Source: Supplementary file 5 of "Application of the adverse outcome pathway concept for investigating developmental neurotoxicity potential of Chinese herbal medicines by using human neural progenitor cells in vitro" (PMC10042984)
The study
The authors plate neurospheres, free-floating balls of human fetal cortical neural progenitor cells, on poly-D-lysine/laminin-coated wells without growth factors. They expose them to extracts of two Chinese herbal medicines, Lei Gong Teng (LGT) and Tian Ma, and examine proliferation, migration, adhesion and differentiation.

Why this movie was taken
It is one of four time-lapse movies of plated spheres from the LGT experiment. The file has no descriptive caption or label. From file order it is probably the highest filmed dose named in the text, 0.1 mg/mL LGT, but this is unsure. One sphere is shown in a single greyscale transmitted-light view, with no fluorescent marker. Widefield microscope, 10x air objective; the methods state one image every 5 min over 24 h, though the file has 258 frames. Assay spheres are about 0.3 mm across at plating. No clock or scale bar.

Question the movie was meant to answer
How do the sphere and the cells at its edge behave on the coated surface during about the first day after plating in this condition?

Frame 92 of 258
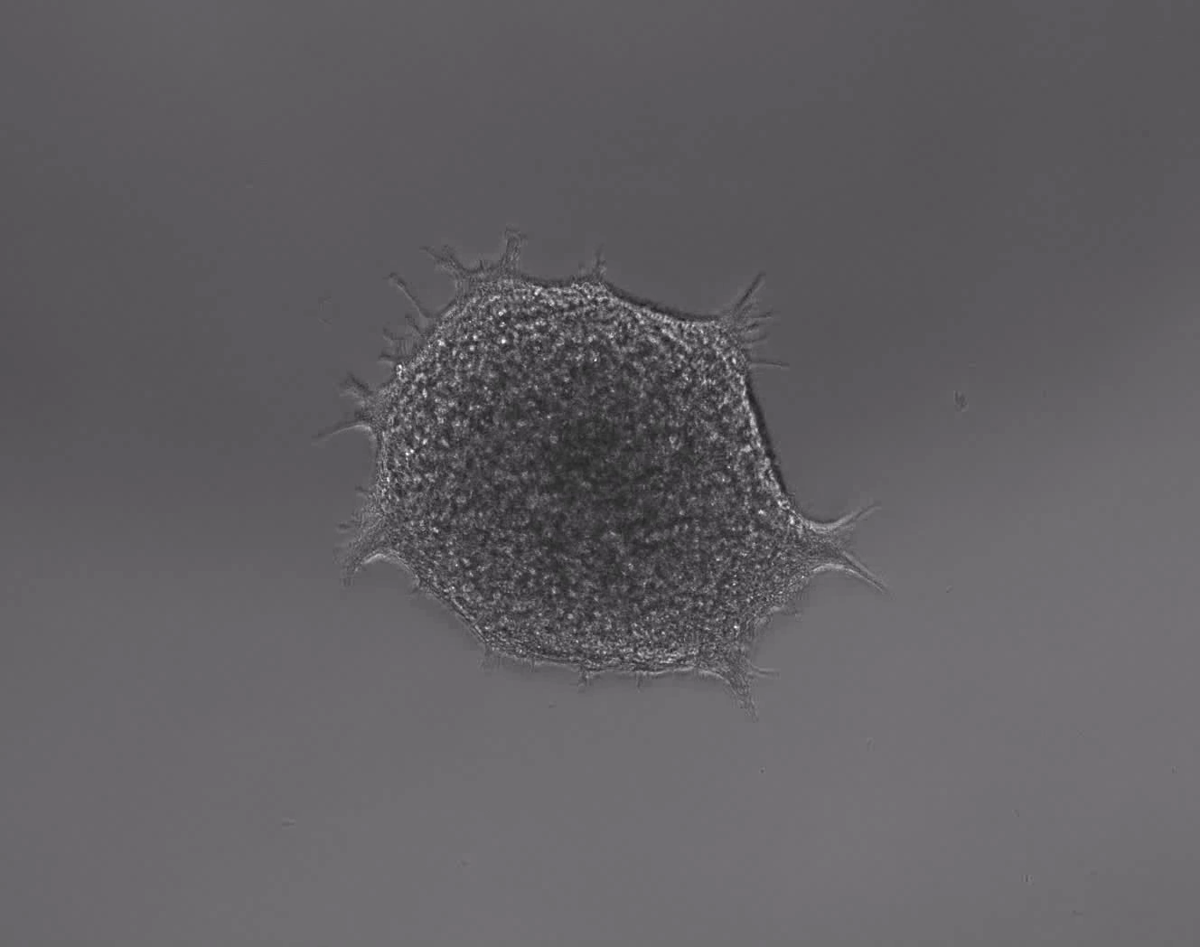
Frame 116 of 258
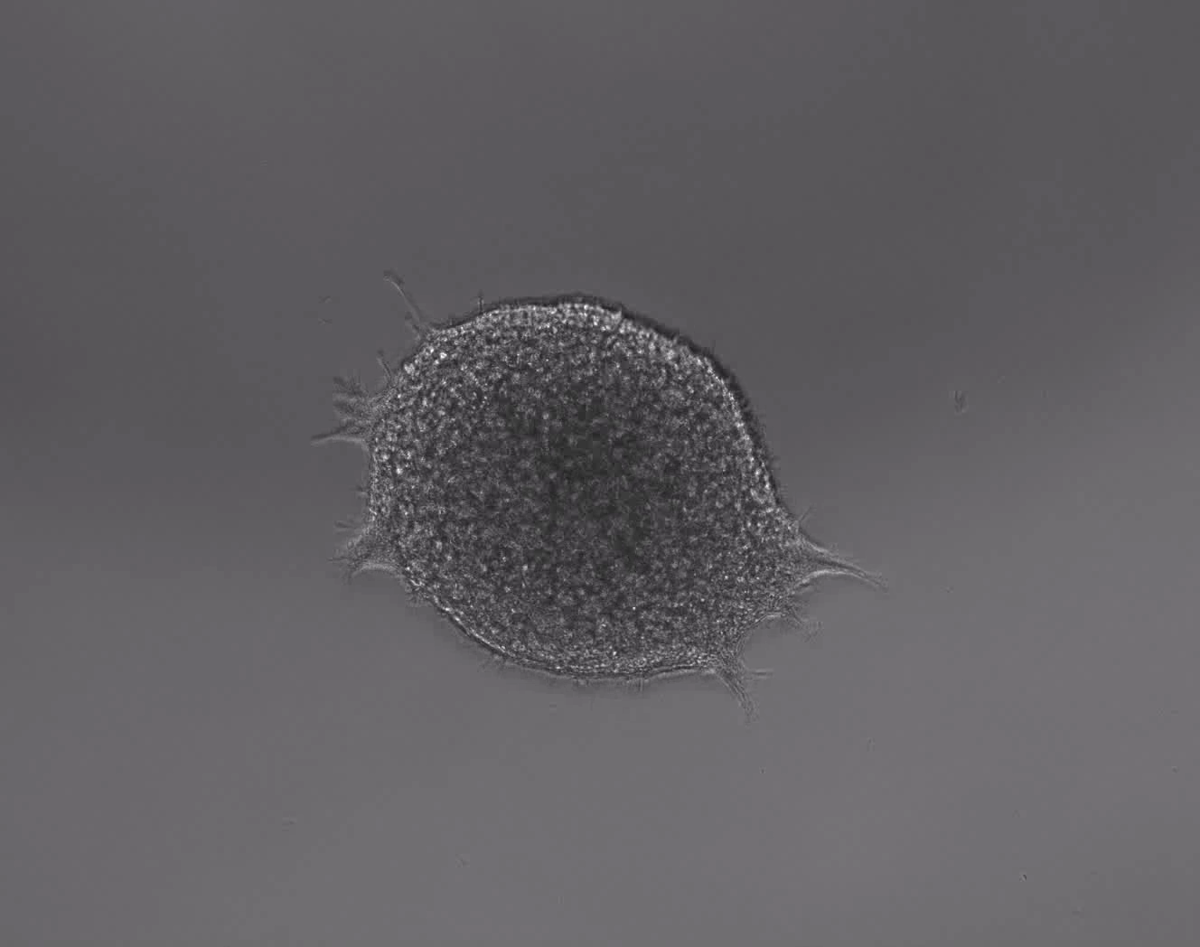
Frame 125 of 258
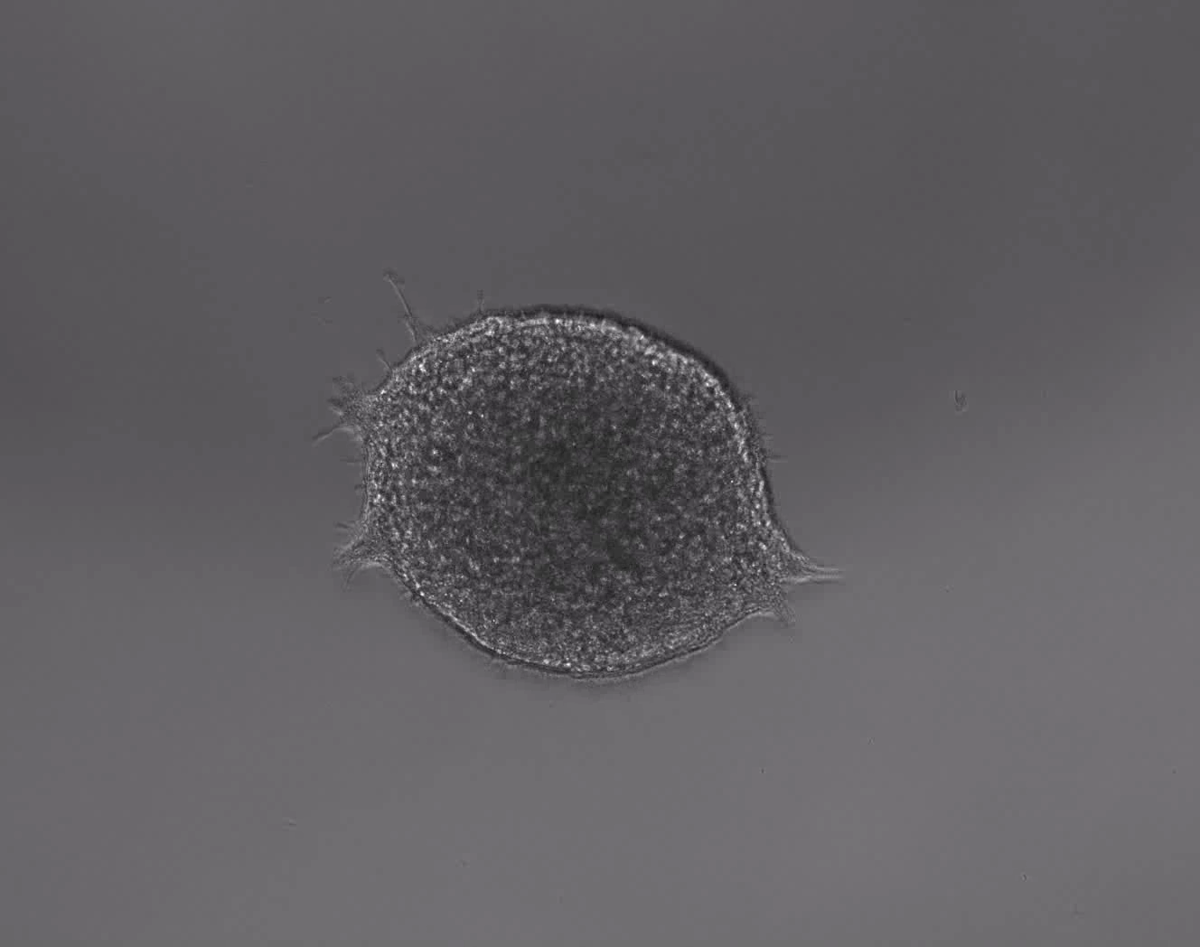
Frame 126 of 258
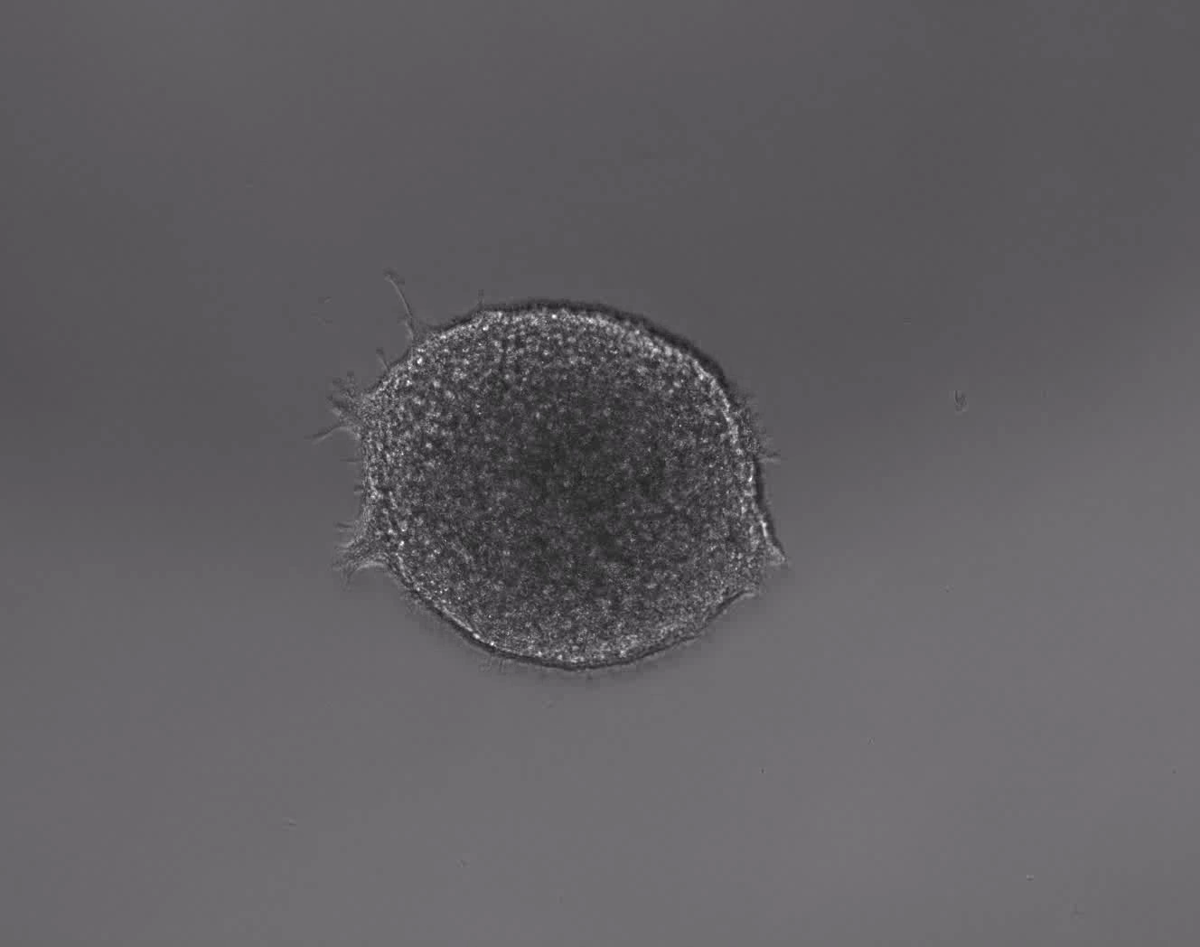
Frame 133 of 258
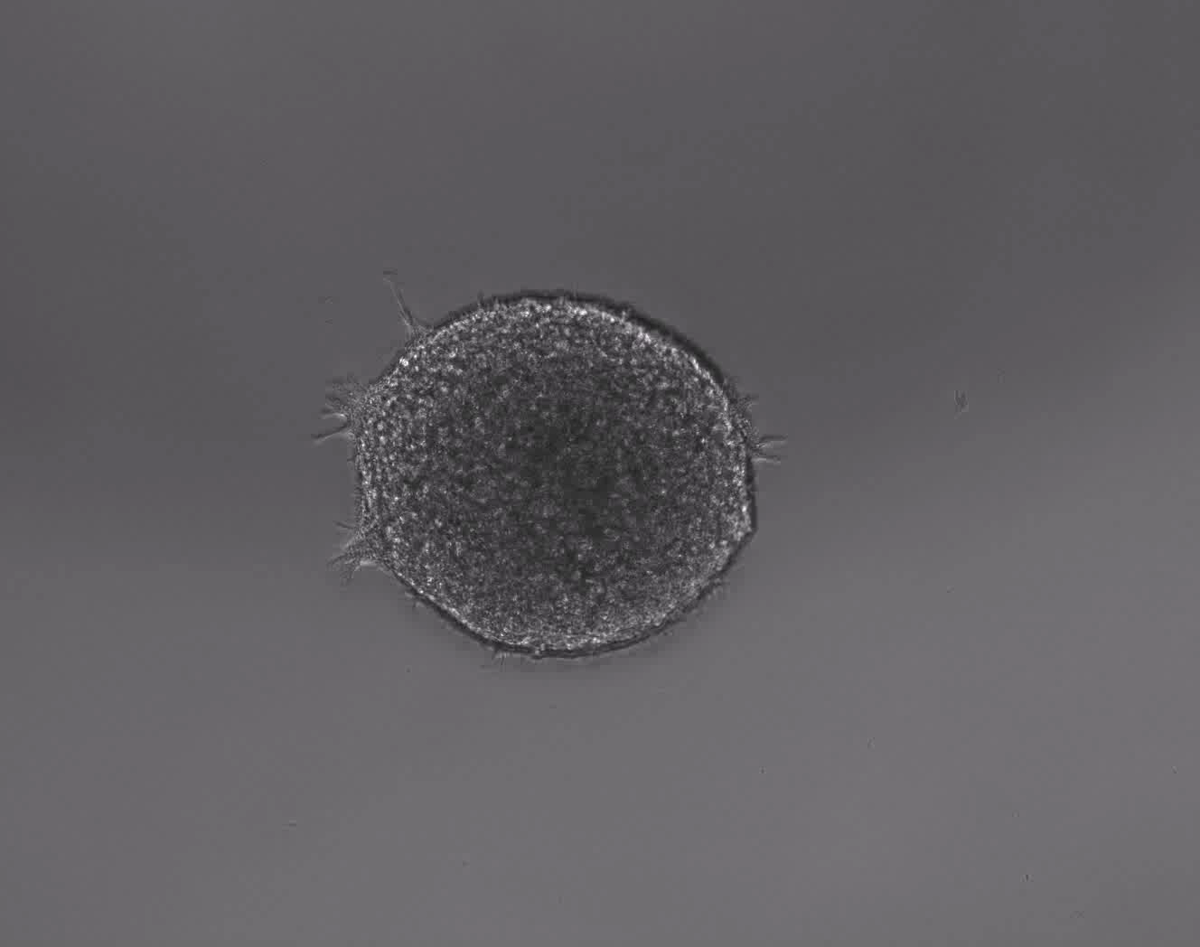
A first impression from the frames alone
Spheres lose grip in abrupt clustered failures, with whole fans of processes going at once. Seen: after hours of holding, anchors go one after another, each within about one frame. The notes place losses at 89, 95, 112, 116, 122, 125 and 126, then 226 and 227. Several separate processes of one fan vanish together, and the margin behind them jumps inward. The opposite flank then holds for about 100 frames before failing in the same way. Inference: load passes from each lost contact to its neighbours, so adhesion fails as a cascade rather than by each process retracting independently. Alternatives are a tissue-wide rise in contractility, slow run-down of adhesion proteins under the extract, or peeling of the laminin coating itself. Peeling would also release a whole fan at once. A single jolt to the dish is unlikely because lone objects on the laminin do not move.

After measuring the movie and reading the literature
A stem-cell ball loses its grip in jumps
In one filmed ball of human brain progenitor cells, probably treated with the herbal extract Lei Gong Teng, hours of spreading ended in six abrupt releases of whole stretches of rim, and the ball moved away from the freed side each time; the film does not show that one release caused the next.

What cannot be tested comes first. This is one sphere, with no replicate, no force measurement and one image per five minutes. Its dose is inferred from file order. Cause and mechanism are therefore untested.

What is seen is clear. The sphere attaches and spreads until frame 73, holds until 94, and finishes smaller than it began. Between 95 and 227 it loses its rim in six releases. The eight largest falls in outline area among 257 intervals are exactly the frames of these releases, 2,311 to 8,312 px against a typical variation of 445. In 6 of 6 the sector drops 26-41 px in one interval at every threshold tried. Texture inside the sphere, measured without the outline, shifts away from the freed side above control in 5 of 6 releases; at 112 the shift is within noise.

Some measurements narrow the first reader's account. Frame 89 is one prong. Three of six sectors slide before release. One prong goes before its fan at 115, and two tufts outlast frame 226. The far margin moves outward clearly only at 116. The right fan at 226-227 is covered by the returning body and partly survives.

Codec refresh, duplicates and stage jolt do not account for it. The other three movies have no such release (0 of 3), and the same detector finds an artificial loss pasted into each of them (3 of 3).

Sector-wise release by a tense body with weak anchors is the best account, 0.65. The proposed cascade from anchor to anchor is not supported: only 1 of 3 choices went to a neighbour of the gap, and at 116 the body moved toward the lower corner, which should have eased it before it failed. Contractile rounding set off by lost adhesion, or dewetting, fits equally well. Adhesion-protein run-down is less likely: exposing spheres alone has no effect, and no adhesion term is enriched.

The source paper reports that cells fail to attach and return to the sphere, and its Fig. 2 shows the bare round end state and its rescue by laminin. Retraction and detachment of aggregates that cannot hold their spread edge is known (PMC11285874), as is feedback from adhesion loss to contraction in single cells (PMC10165398). What remains is the stepwise time course in one neurosphere: a new case of a known kind, of modest interest.

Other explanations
1. Cascade between anchors by load passing to neighbours (first reader). The needed test, cutting an anchor, cannot be run. Release order came out against or neutral: 54, 120, 90, 312, 345, then 129-216 deg. Of the three transitions with a real choice, 1 of 3 went to a rim neighbour of the gap (120 to 90); 54 to 120 skipped 90, and 90 to 312 skipped both neighbours. Interior motion at 116 was 7 px toward the lower side, which should unload the lower corner that failed six frames later. The left flank bordered the gap and lasted 100 frames more. For: five of six releases fall in frames 95-126. Rim bins near each other release at similar times, but every sector model predicts that. 0.15.
2. Contractile rounding triggered by partial adhesion loss (PMC10165398, single cells, ROCK dependent). Fits clustering and final size below start; no myosin data. 0.35, compatible with the best explanation.
3. Tissue dewetting or retraction of an unstable spread aggregate (PMC11285874 and the dewetting work it cites). Same class as the best explanation. 0.4, compatible.
4. Run-down of adhesion proteins. For: PLEC -2.8 at 24 h, 0.1 mg/mL. Against: sphere pre-exposure alone has no effect; no adhesion or migration GO term enriched. 0.1 as main cause.
5. Laminin peeling. Unlabelled, so cannot be excluded; new processes do hold on the right after 126. 0.1.
6. Jolt or splice. Speck still; no matching jump in 3 of 3 other movies, though shared filming is unknown. 0.02.
7. Independent retraction of each process. Single prongs do go alone (89, 115), but 87 degrees in three frames after about 100 quiet frames argues against it as the whole account. 0.05.

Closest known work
PMC11285874 (passages opened), nearest outside paper: cell aggregates on adhesive micropatterns cannot stabilise protrusions past the boundary; these retract, cells detach and move back and up, in cycles. Same: failed hold, retraction, return to the aggregate. Differs: cyclic, steady, boundary set by pattern; no final rounding by sector. It cites aggregate dewetting and 're-entrant wetting' papers that I have not read and that may be closer.
PMC10165398 (passages opened): positive feedback between adhesion loss and contractility in single cells.
PMC10042984 (source, opened): impaired adhesion and return to the sphere.
PMC2925891 (search result only): bond-cluster theory.
Barenys 2017 (EGCG neurospheres): cited, not found by search.
Left as new: the stepwise, sector-wise time course in a neurosphere under this exposure, from one sphere.

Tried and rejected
First segmentation returned nothing. Outline centroid as evidence of recoil was replaced by interior texture motion, because losing rim shifts a centroid by itself; the new test keeps 5 of 6 releases and drops 112. Rim-bin permutation test is not evidence for a cascade. The median-window release frame lags 2-3 frames and was not used. Slow recoil term unconstrained by fit. Centroid steps in other movies are segmentation noise. Earlier wording that rims were flat before every release was wrong: true in 3 of 6. Literature searches 18-21, 31, 32, 35-37 found no matching neurosphere case.

